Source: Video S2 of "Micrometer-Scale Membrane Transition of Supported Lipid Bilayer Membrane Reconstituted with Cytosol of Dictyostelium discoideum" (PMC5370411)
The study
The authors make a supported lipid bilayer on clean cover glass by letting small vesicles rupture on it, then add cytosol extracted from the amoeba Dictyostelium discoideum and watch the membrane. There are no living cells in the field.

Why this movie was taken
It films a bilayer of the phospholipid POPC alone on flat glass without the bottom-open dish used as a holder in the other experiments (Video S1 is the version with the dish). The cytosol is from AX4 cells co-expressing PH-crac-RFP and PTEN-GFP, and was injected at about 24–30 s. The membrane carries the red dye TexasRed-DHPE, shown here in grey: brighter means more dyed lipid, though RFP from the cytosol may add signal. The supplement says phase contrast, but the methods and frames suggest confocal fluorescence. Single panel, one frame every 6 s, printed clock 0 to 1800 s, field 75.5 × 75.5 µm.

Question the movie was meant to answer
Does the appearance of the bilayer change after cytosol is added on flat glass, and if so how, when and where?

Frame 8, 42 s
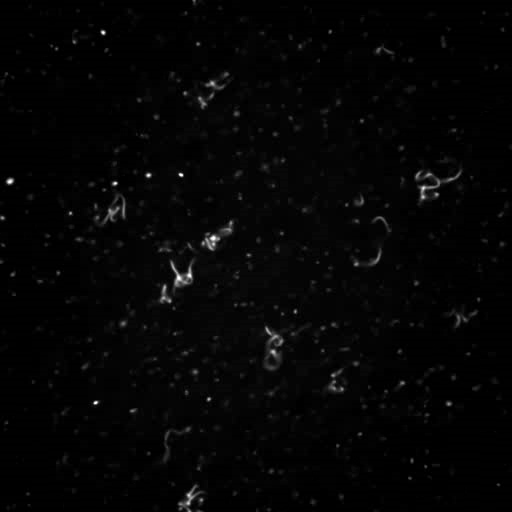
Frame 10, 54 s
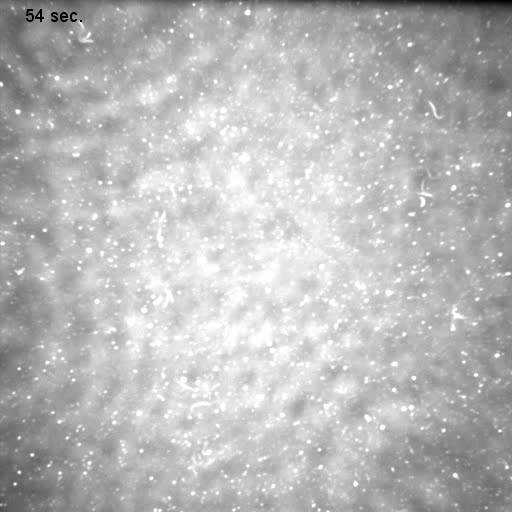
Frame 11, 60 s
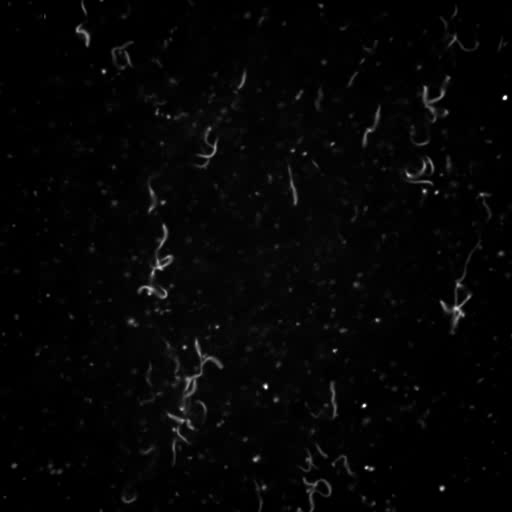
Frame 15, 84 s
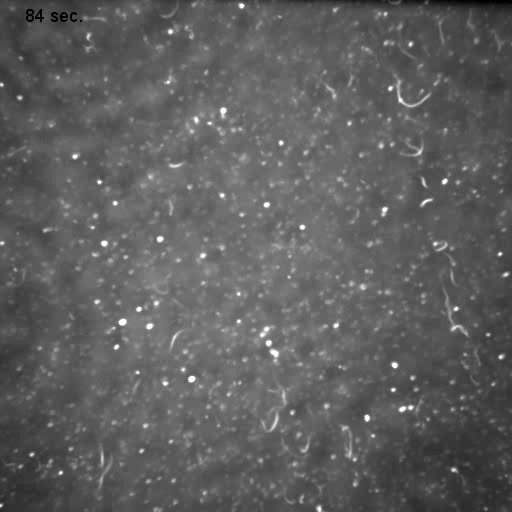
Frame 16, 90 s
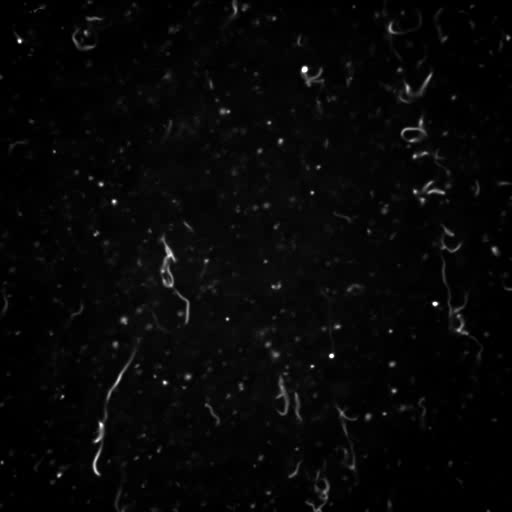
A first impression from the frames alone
A plain POPC bilayer puts out tangled strands within about 6–18 s of cytosol arriving. Seen: no strands at 0–24 s, hooks and rings by 36 s, and branched tangles of 5–10 µm by 42–60 s. Established: POPC is zwitterionic and has no phosphoinositides, so specific PH-crac recruitment is not expected, and earlier work cited in my summary found POPC on glass unaltered by similar cytosol. Inference: curvature-inducing or lipid-inserting cytosolic proteins, or injection shear acting on weakly held membrane or attached vesicles, draws out tubules. The strands could also be protein filaments carrying dye or RFP, which one channel cannot exclude.

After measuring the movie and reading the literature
Amoeba cytosol brings lipid tubes on flat bilayer
In one movie, dye-bright flexible tubes appear about 6-18 seconds after amoeba cell extract is added to a plain lipid film on glass, but the authors already report and picture these tubes, and no test here separates protein action from salt change or flow.

Untested first: no buffer-only or boiled-cytosol injection on flat glass exists, there is one colour channel, and no frame above the bilayer was taken before injection. The cause of the tubes is therefore open, and everything below rests on one movie.

A bilayer of POPC lies on cover glass, covered with about 1,400 dyed specks. Dictyostelium cytosol enters at 24-30 s. Hooks are visible at 36 s, tangles at 42 s; the count is 13 at 42 s, 23 at 60 s, 6 at 330 s and 0 at 474 s. The first reader's description is correct.

The onset is less clean than it looks. Pre-injection frames lie in the bilayer plane and the view goes nearly black at 30-42 s. The same count misses strands visible by eye at 54 and 84 s, so its zeros before injection prove little. A strict line filter scores 42 at 84 s against 2-5 before, but at a loose threshold baseline scores as high, and pasted-in strands are recovered only when strong. The best evidence is plain: hooks can be seen in the very bright 54 s frame and none in the five frames before injection.

The strands behave like fluid membrane. Of three long tubes followed, all shorten; two end as compact bright bodies at their tether and one retracts out of the frame. Rounding-up alone does not explain the bodies, since one jumps in size within 12 s and the other gains brightness as another body joins. Strands share a moderate, slowly turning axis, and most attached specks lose their positions on injection while the background stays registered; speck counts themselves depend on focus. I infer that loosely held membrane supplies the tubes and currents help draw them. Several tubes extend in from the frame edges, so arrival from outside is possible.

Protein action is permitted, not shown. The bilayer is in PBS and the extract in phosphate buffer; boiled cytosol is described only for pores. The dish movie is no fair negative.

The finding is in the source paper: text, Video S2 legend and Figure S5 with arrows. The remaining supplement pages and Figures 2, 4 and 5 add no tube control. Related papers show tubules with peptides or Min proteins and tube networks without protein. What is left as new is small: onset at 36-42 s, shared axis, and shortening of three tubes. Buffer alone at matched flow would settle the cause.

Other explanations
1. Protein filaments carrying dye or RFP, about 5%: single channel cannot exclude; shortening into compact bodies (2 of 3 followed) argues against. 2. Strands present before injection and revealed only by refocusing, about 5-10%: no pre-injection frame above the bilayer; against it the hooks visible at 54 s, the strict-threshold comparison of 84 s with baseline, and 0-1 strands in the dark 30 s frame. 3. Tubes carried in by the injection rather than formed here, about 15%: long tubes extend in from the bottom and top edges; at 6 s per frame not excluded. 4. PH-crac or PTEN acting specifically: not tested; the paper reports PTEN-GFP at the POPC bilayer in the dish (Fig. 4C). 5. Display scaling or compression: can alter visibility but not create moving, persistent strands also shown in Fig. S5.

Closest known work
Nearest: PMC5370411 (opened, source): the same tubes in the same movie; what is left is only finer timing and fate in one movie. PMC8537239 (opened at passages): simulations of temporins extruding lipid tubules, citing Domanov & Kinnunen 2006 and Kinnunen 2015 on supported bilayers (not opened); same outcome, but purified peptides and POPC:POPG. PMC7986748 (opened at passages): Min proteins deform flat vesicles on a supported bilayer into tubules; different proteins. PMC13217610 (opened at passages): tube networks from spin-coated DOPC on glass without protein; different preparation. PMC12735085 (abstract opening only): Pep-1 erodes POPC patches at edges; not tubes.

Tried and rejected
Elongated-object and ridge counts as proof of absence before injection: they miss visible strands in bright frames or fail spike-in. First line-filter run gave no output; lighter version usable only at strict thresholds and low sensitivity. Dish movie as negative control: unfavourable plane. Mass conservation of a tube becoming a body: not shown, summed intensity rises and bodies saturate. First reader's statement that POPC on glass was unaltered by similar cytosol: not true of this paper, which reports pores and tubes in POPC alone.

